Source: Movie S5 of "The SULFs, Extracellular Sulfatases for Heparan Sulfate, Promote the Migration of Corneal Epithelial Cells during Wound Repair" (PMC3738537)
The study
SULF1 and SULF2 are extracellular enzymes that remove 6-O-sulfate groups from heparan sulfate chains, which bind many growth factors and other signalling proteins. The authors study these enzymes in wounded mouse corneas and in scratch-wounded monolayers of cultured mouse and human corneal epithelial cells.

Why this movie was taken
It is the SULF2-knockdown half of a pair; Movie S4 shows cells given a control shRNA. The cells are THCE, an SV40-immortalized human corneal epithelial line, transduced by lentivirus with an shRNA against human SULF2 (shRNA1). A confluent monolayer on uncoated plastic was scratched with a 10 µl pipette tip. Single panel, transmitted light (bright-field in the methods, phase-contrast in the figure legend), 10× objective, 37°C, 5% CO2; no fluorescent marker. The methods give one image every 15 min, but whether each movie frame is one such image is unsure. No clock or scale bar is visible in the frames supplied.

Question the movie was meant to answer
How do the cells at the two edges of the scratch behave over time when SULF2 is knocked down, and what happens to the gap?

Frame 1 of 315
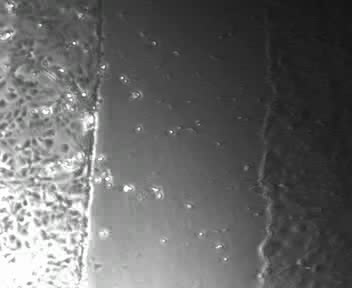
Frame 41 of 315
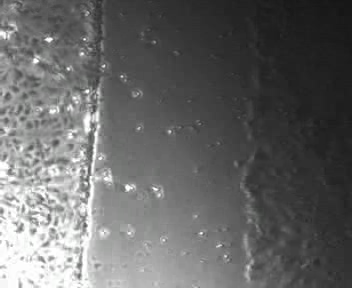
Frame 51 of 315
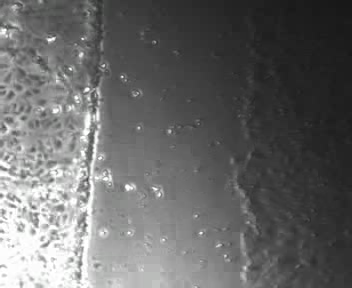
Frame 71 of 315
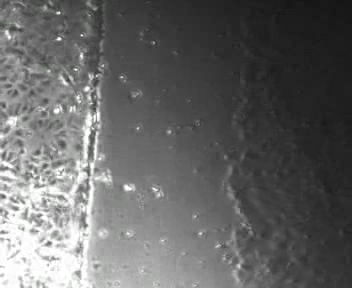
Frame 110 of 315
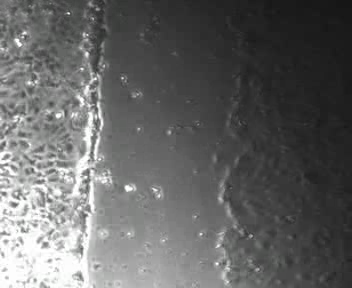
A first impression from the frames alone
Cells behind the stalled margin first flow into it and compress, then stretch as the margin yields. Seen: what looks like one persistent bright body behind the bowed stretch drifts gapward in almost every close-up. By eye it moves about a tenth of the original gap by frame 71, while the margin ahead hardly moves. It moves somewhat less again by about frame 207, then nearly stops while the margin keeps advancing. Its distance to the edge shrinks by about a quarter early and is roughly restored by frame 315. The notes describe cells behind the pile as reshuffling and mention persistent refractile bodies, but not this directed drift or its reversal. Inference: followers migrate toward a blocked edge and build the pile, and later the same strip lengthens as cells flatten and spill out. If so, these SULF2-depleted cells are not immotile on this side. Their motion is stored as compression, and margin position alone under-reports migration. Alternatives: the body crawls over the sheet, or different bodies are being linked as one.

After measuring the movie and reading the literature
Cells press into a stuck wound edge
Behind one edge of a scratch wound that hardly moved for about seven hours, the cells kept moving toward it and became squeezed against it, and slow edges in wild-type and mutant mouse cells showed the same pattern, so it is not particular to SULF2 loss; only part of the squeezed sheet later lengthened again.

What could not be tested comes first: the height and adhesion of the wound rim, nuclear density with labels, and whether followers crawl or recoil. Two tests came out against the reader's fuller story. Dark-spot density does not rise while the edge is stalled, and the later stretch is local: 5 of 20 row blocks lengthen by more than 3 px.

The core observation holds. The movie contains 63 images over about 16 h, and the bare gap is still. The bright body is one object. It moves 10.5 px by frame 71 (6% of the gap), 13 px more by frame 207, then 3-4 px. Its distance to the margin falls 23% and is restored.

It does not move alone. A 40 px strip of the left sheet shortens in 20 of 20 row blocks by frame 145, mostly within 40 px of the edge. In rows 80-160 the textured rim widens from 9 to 23 px, so much of the incoming material probably joined a pile; that is inferred, and the rim lower down does not widen. In the bowed rows, recovery is about half sheet and half outer spreading.

Is it SULF2? Across margins measured in frames 5-75, the four slow ones all compress: S5 left, and the right margins of S1 wild type, S2 and S3. None of four faster ones clearly does. Cells well behind move 11-31 px in one group and 11-30 px in the other. The knockdown's own right margin advances. So an edge can stall while cells behind it move, in wild-type cells as well. Limits: the edge finder sat outside the visible edge and inflates these values; hand-placed edges give the same sign but less, and S2 is weak. Compression also appears later at two advancing margins, and row-by-row edge advance does not predict it. The control's left margin gave conflicting results through an edge-finding failure and is not relied on.

The likeliest explanation is a locally held rim, probably left by the scratch, with elastic recoil a serious partial rival.

The paper's scratch figures (3, 5, 6, 7) show stills, gap or edge speed only. Its conclusion rests on replicates, two shRNAs and rescue, which this does not overturn. The nearest opened study found edge spreading with little or retrograde follower motion, the reverse arrangement. What is left is a modest new case: gap width can under-report motion behind a held edge.

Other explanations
1) The body crawls alone, or different bodies were linked: rejected (about 3%). Correlation is at least 0.91 and surrounding texture moves with it in 20/20 blocks.
2) Stage drift or flow artefact: rejected as the cause (about 2%). The gap is static and the synthetic test passes.
3) SULF2-specific failure of edge cells, with followers still moving: about 12%. Against: S5 right advances, and S1 wild-type right also compresses. Not excluded as a modifier; there is one knockdown and one control movie, and the control's left margin could not be measured early.
4) Elastic recoil of tissue dragged back by the tip rather than crawling: about 25% as a large part of the early motion (it overlaps the main explanation). For: oblique streaks at the edge in frame 5. Against: in rows 60-130 inflow is as large in frames 75-145 as in 5-75 and reaches the left border. For, again: inflow falls to 2-5 px afterwards there.
5) Growth pressure: BrdU uptake was similar in knockdown and control; a contribution is untested and probably small early (inference).

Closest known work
Nearest opened: PMC3167843 (passages). Same: separates edge from submarginal motion by PIV in an epithelial wound, with scratch compared with damage-free removal. Differs in sign: early healing there is edge spreading 'despite minimal or even retrograde migration of the submarginal cells'; here the edge stalls and followers advance. Left as new: that arrangement, followed over 16 h, with partial local re-extension.
PMC8064576 (opened by passages): endothelial scratch versus insert removal; marginal cells spread more after scratch. No held rim in the passages read.
PMC4208362 (opened by passages): leading-edge position alone cannot uniquely give motility and proliferation. Same general caution, different reason.
Not opened, abstract openings only: PMC11378474 (compressive stress from collective migration, jamming or extrusion), PMC5990758 (velocity profiles behind a free front), PMC7723264 (keratinocytes bypass immobile obstacles).
Searches covered open-access titles and abstracts only, so absence is weak evidence.

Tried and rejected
- Sheet-wide 'then stretch': rejected; 9/20 blocks lengthen after frame 175, 5/20 by more than 3 px.
- Planar crowding during the stall: not supported by dark-spot counts.
- My first-draft claim that the S5 right margin has a stretching gradient: withdrawn. With the edge followed it is -3.2 [-8.3, 1.4] (9/18 blocks negative), then slightly compressive (15/19).
- Control S4 left: extension was seen in checks from frame 75 (+5.8, +5.8, +8.1 px), but the a check edge finder gave the opposite sign (-5.3 [-10.7, -0.2]) after locking onto substrate texture far from the true edge. I discard that value and no longer use S4 left as main support; S4 right is used (1/11, then 0/17 blocks negative).
- A check values for S2 left (edge wrong) and S1 in frames 75-135 (edge lost) discarded.
- Edge by largest gap component failed after about frame 235; replaced. Late edges in rows 235-285 not used.
- Rim width unusable after about frame 155.

